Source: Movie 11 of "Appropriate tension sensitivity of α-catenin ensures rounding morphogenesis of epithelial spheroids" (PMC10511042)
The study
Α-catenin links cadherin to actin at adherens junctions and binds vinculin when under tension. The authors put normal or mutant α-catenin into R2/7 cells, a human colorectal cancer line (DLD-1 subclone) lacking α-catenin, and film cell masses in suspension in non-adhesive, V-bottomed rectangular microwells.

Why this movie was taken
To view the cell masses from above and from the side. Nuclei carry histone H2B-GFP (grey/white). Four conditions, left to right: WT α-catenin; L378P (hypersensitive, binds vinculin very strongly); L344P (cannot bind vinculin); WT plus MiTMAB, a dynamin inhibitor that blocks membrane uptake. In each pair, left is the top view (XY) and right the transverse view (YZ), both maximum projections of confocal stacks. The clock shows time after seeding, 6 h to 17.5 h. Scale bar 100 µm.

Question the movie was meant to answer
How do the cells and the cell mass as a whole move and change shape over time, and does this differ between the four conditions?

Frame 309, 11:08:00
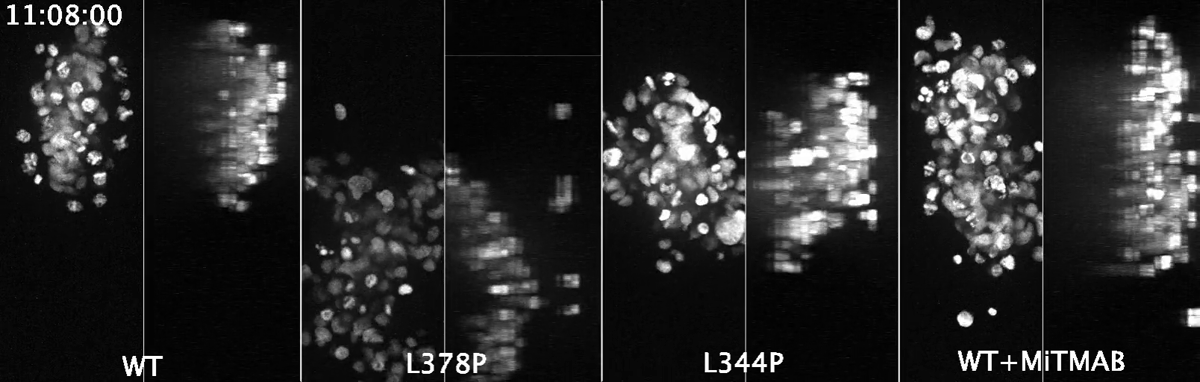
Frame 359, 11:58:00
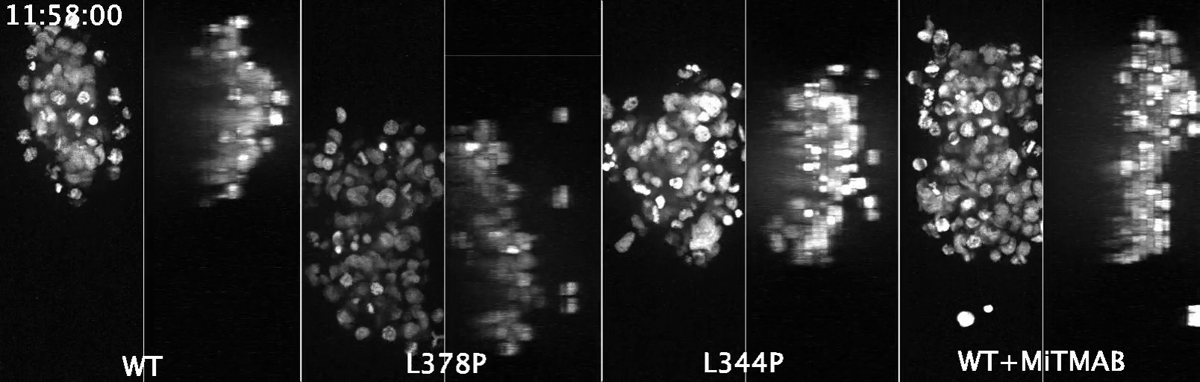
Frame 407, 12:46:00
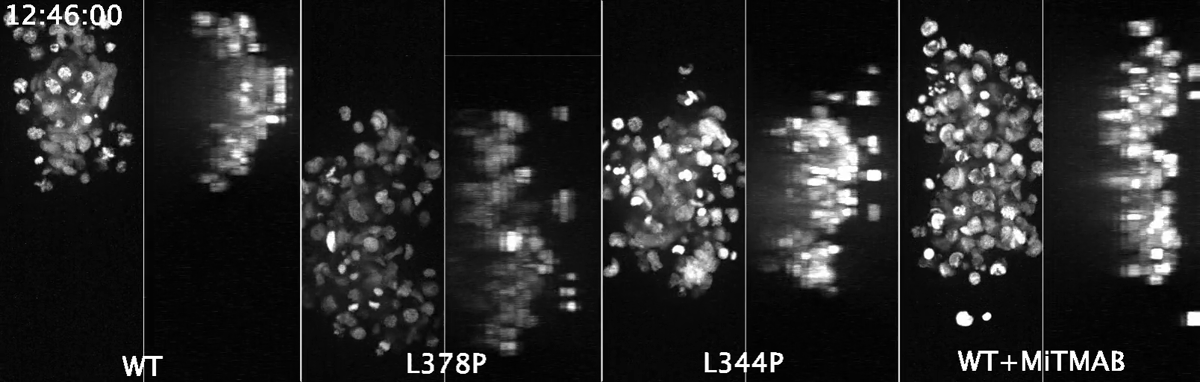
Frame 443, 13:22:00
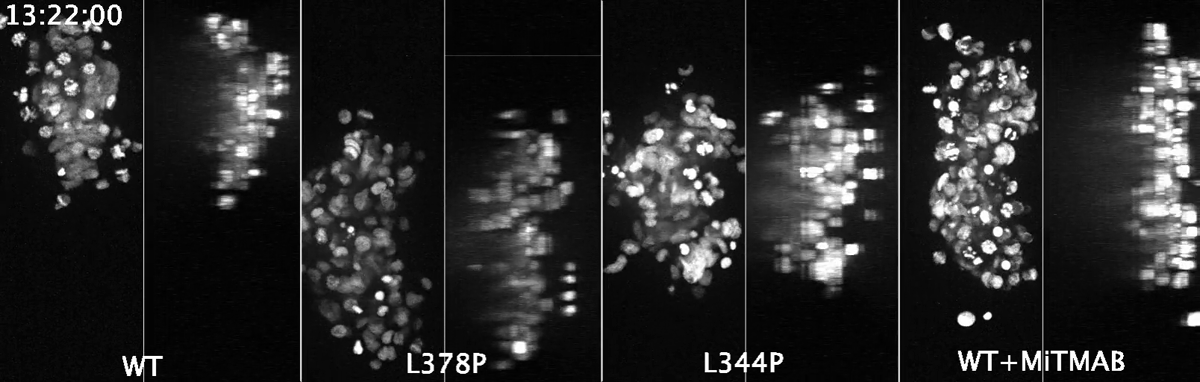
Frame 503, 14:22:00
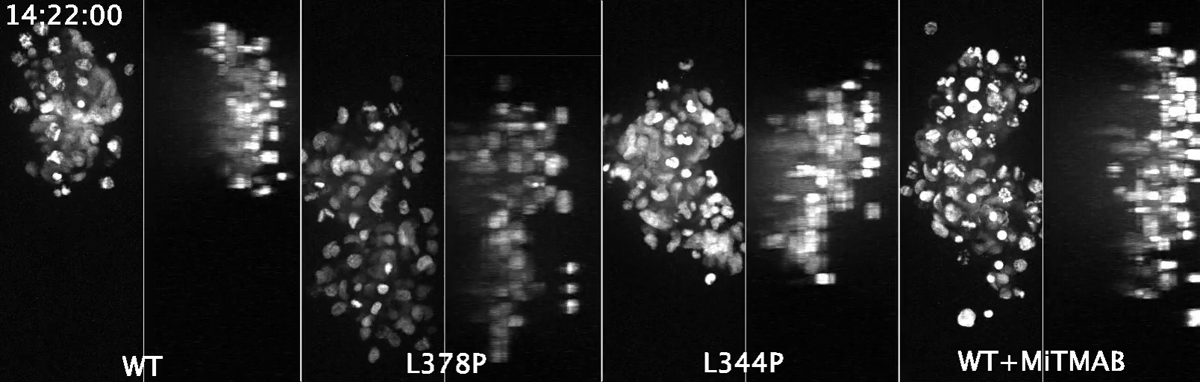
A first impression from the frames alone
Sister chromatin sets separate a little, then stay condensed at nearly fixed spacing. Seen: a bar of chromatin at the edge (11:54) becomes two parallel bars (11:58). A close pair is still there at 12:14 and 12:34, roughly 7 µm apart. A similar pair at the waist keeps its spacing from about 13:00 to 13:32. It may or may not be the same cell, because identity cannot be followed through the rolling of the mass. Knowledge: anaphase normally widens within minutes and chromatin then decondenses. Inference: dynamin inhibition, drug toxicity or imaging stress stalls late mitosis, with sisters failing to move apart, and this could feed the later cell death. It is more specific than a metaphase block, because sister separation has begun.

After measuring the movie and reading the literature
Paired chromatin bars: stalled mitoses, not shown drug-specific
Two long-lasting paired chromatin figures in the drug-treated mass are real, but one is a chromosome plate with chromosomes left on both sides, and at least two untreated normal cells also stay stuck in mitosis, so the movie does not show a drug-induced stall after sister separation.

What could not be tested comes first. I have no mitotic index, no start-to-end mitotic duration, no spindle marker and no spacing series in untreated WT. The argument rests on two MiTMAB cells, two untreated WT cells followed by eye and one measured L344P anaphase, with one mass per condition.

Edge cell (1 of 1). Its bright bar does not split between 11:54 and 11:58. It is present at 11:46, with dim granular chromatin on both sides by 11:50-11:52. Profiles show one narrow peak near saturation and a weaker shoulder on each side, mostly 7-9 px (about 7-9 µm) away. A metaphase plate with chromosomes stranded on both sides fits this better than two sister sets. The later 'pair' is the plate and its remaining flank, held to about 12:42. One frame (395) shows nearly equal peaks and a few fits failed.

Waist cell (1 of 1). Two condensed bodies, about 6.6 µm apart, persist from about 12:18 to 14:02 if my hand-guided track holds across two jumps. Spacing does not grow and the bodies are unequal. The smaller appears as rounded lumps for a while, then as one body again. Stall, aberrant separation and dying all remain possible.

The eye and ruler can see a normal anaphase: in one L344P cell a plate gives two equal bars about 8 px apart, 10.5 px two minutes later and 12 px by 12:36, with a dip between.

Untreated WT speaks against drug specificity. One plate-with-caps cell lasts through most of 10:02-11:34, and one X-shaped figure from 12:16 to 13:46 without dividing. This partly meets the first reader's refutation condition: persistence is seen, but equal spacing over time was not measured. Frequency was not compared, so MiTMAB may still lengthen or multiply stalls; dead-looking nuclei are far more abundant with it later.

The cause is inferred. Imaging at 10 s intervals for 11.5 h and the known effect of blue light on mitosis and alignment make imaging stress the leading candidate. Dividing L344P cells argue against light alone; clone or H2B-GFP level may matter. MiTMAB's reported action in HeLa is failure at abscission after otherwise normal mitosis, which does not predict this picture.

Fig. 7, Fig. S9 and the searched text do not report it; three other movies lack nuclei. Nothing new is established: a real stall, partly misread, of a kind already described.

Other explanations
1. Dynamin inhibition stalls cells after sister separation. For: waist cell, two bodies at near-fixed spacing for over an hour. Against: edge cell has two flanks; 2 untreated WT cells also stall; MiTMAB in HeLa allows mitosis up to abscission with about 30 min exit delay. About 0.1.
2. MiTMAB or its toxicity lengthens a pre-anaphase stall that also exists in WT. For: more dead-looking nuclei with the drug. Against: nothing measured. Untested, about 0.25.
3. Aberrant separation during a long arrest, waist cell only. For: two parallel bars at 421-449 and again at 475-483. Against: a ring precedes, bodies unequal. About 0.25 for that cell.
4. Dying nucleus in fragments, waist cell. For: smooth saturated lumps around 451-471. Against: bar-like outlines before, two bodies again after. About 0.3.
5. WT clone or H2B-GFP effect without light. For: both followed sets are WT, clones isolated singly. Against: L378P not surveyed. About 0.25.
6. Two overlapping cells in projection, edge cell. Stable geometry for about 56 min argues against. About 0.1.
Rivals 2 and 5 and imaging stress can act together, so these do not sum to 1.

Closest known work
Nearest, opened: PMC10620154, intense 488 nm light on H2B-mNeonGreen RPE1 cells prolongs mitosis and delays chromosome alignment. Same: fluorescent H2B, repeated confocal stacks, alignment problem. Differs: 2D cells, known light dose. Left as new: nothing established, only an example in an aggregate with unproven cause.
PMC3142233, opened: MiTMAB in HeLa causes cytokinesis failure then apoptosis, earlier mitosis normal. Same: drug. Differs: predicts binucleation.
PMC5438690, opened: in spheroids chromosomes segregate but cytokinesis fails. Same: 3D, histone-GFP. Differs: anaphase proceeds.
PMC9066052, abstract only: misaligned chromosomes outside the spindle zone delay mitosis. Same: unaligned chromosomes. Differs: cause, system.
PMC3567983, abstract only: clathrin inhibitor pitstop 2 traps HeLa in metaphase. Same: endocytic inhibitor. Differs: target.

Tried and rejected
Template tracking of the waist cell drifted; replaced by hand-guided positions. Tracking of the X-shaped WT cell was lost at 417; continuity judged by eye. Pair detection, 16 candidates inspected: mostly interphase nuclei or plate-plus-mass cells, so totals are not used as rates, and its linked L344P 381-387 event is not relied on. Mitotic index not attempted (projection overlap, saturation). Movies 9, 10, 12 unusable for chromatin.

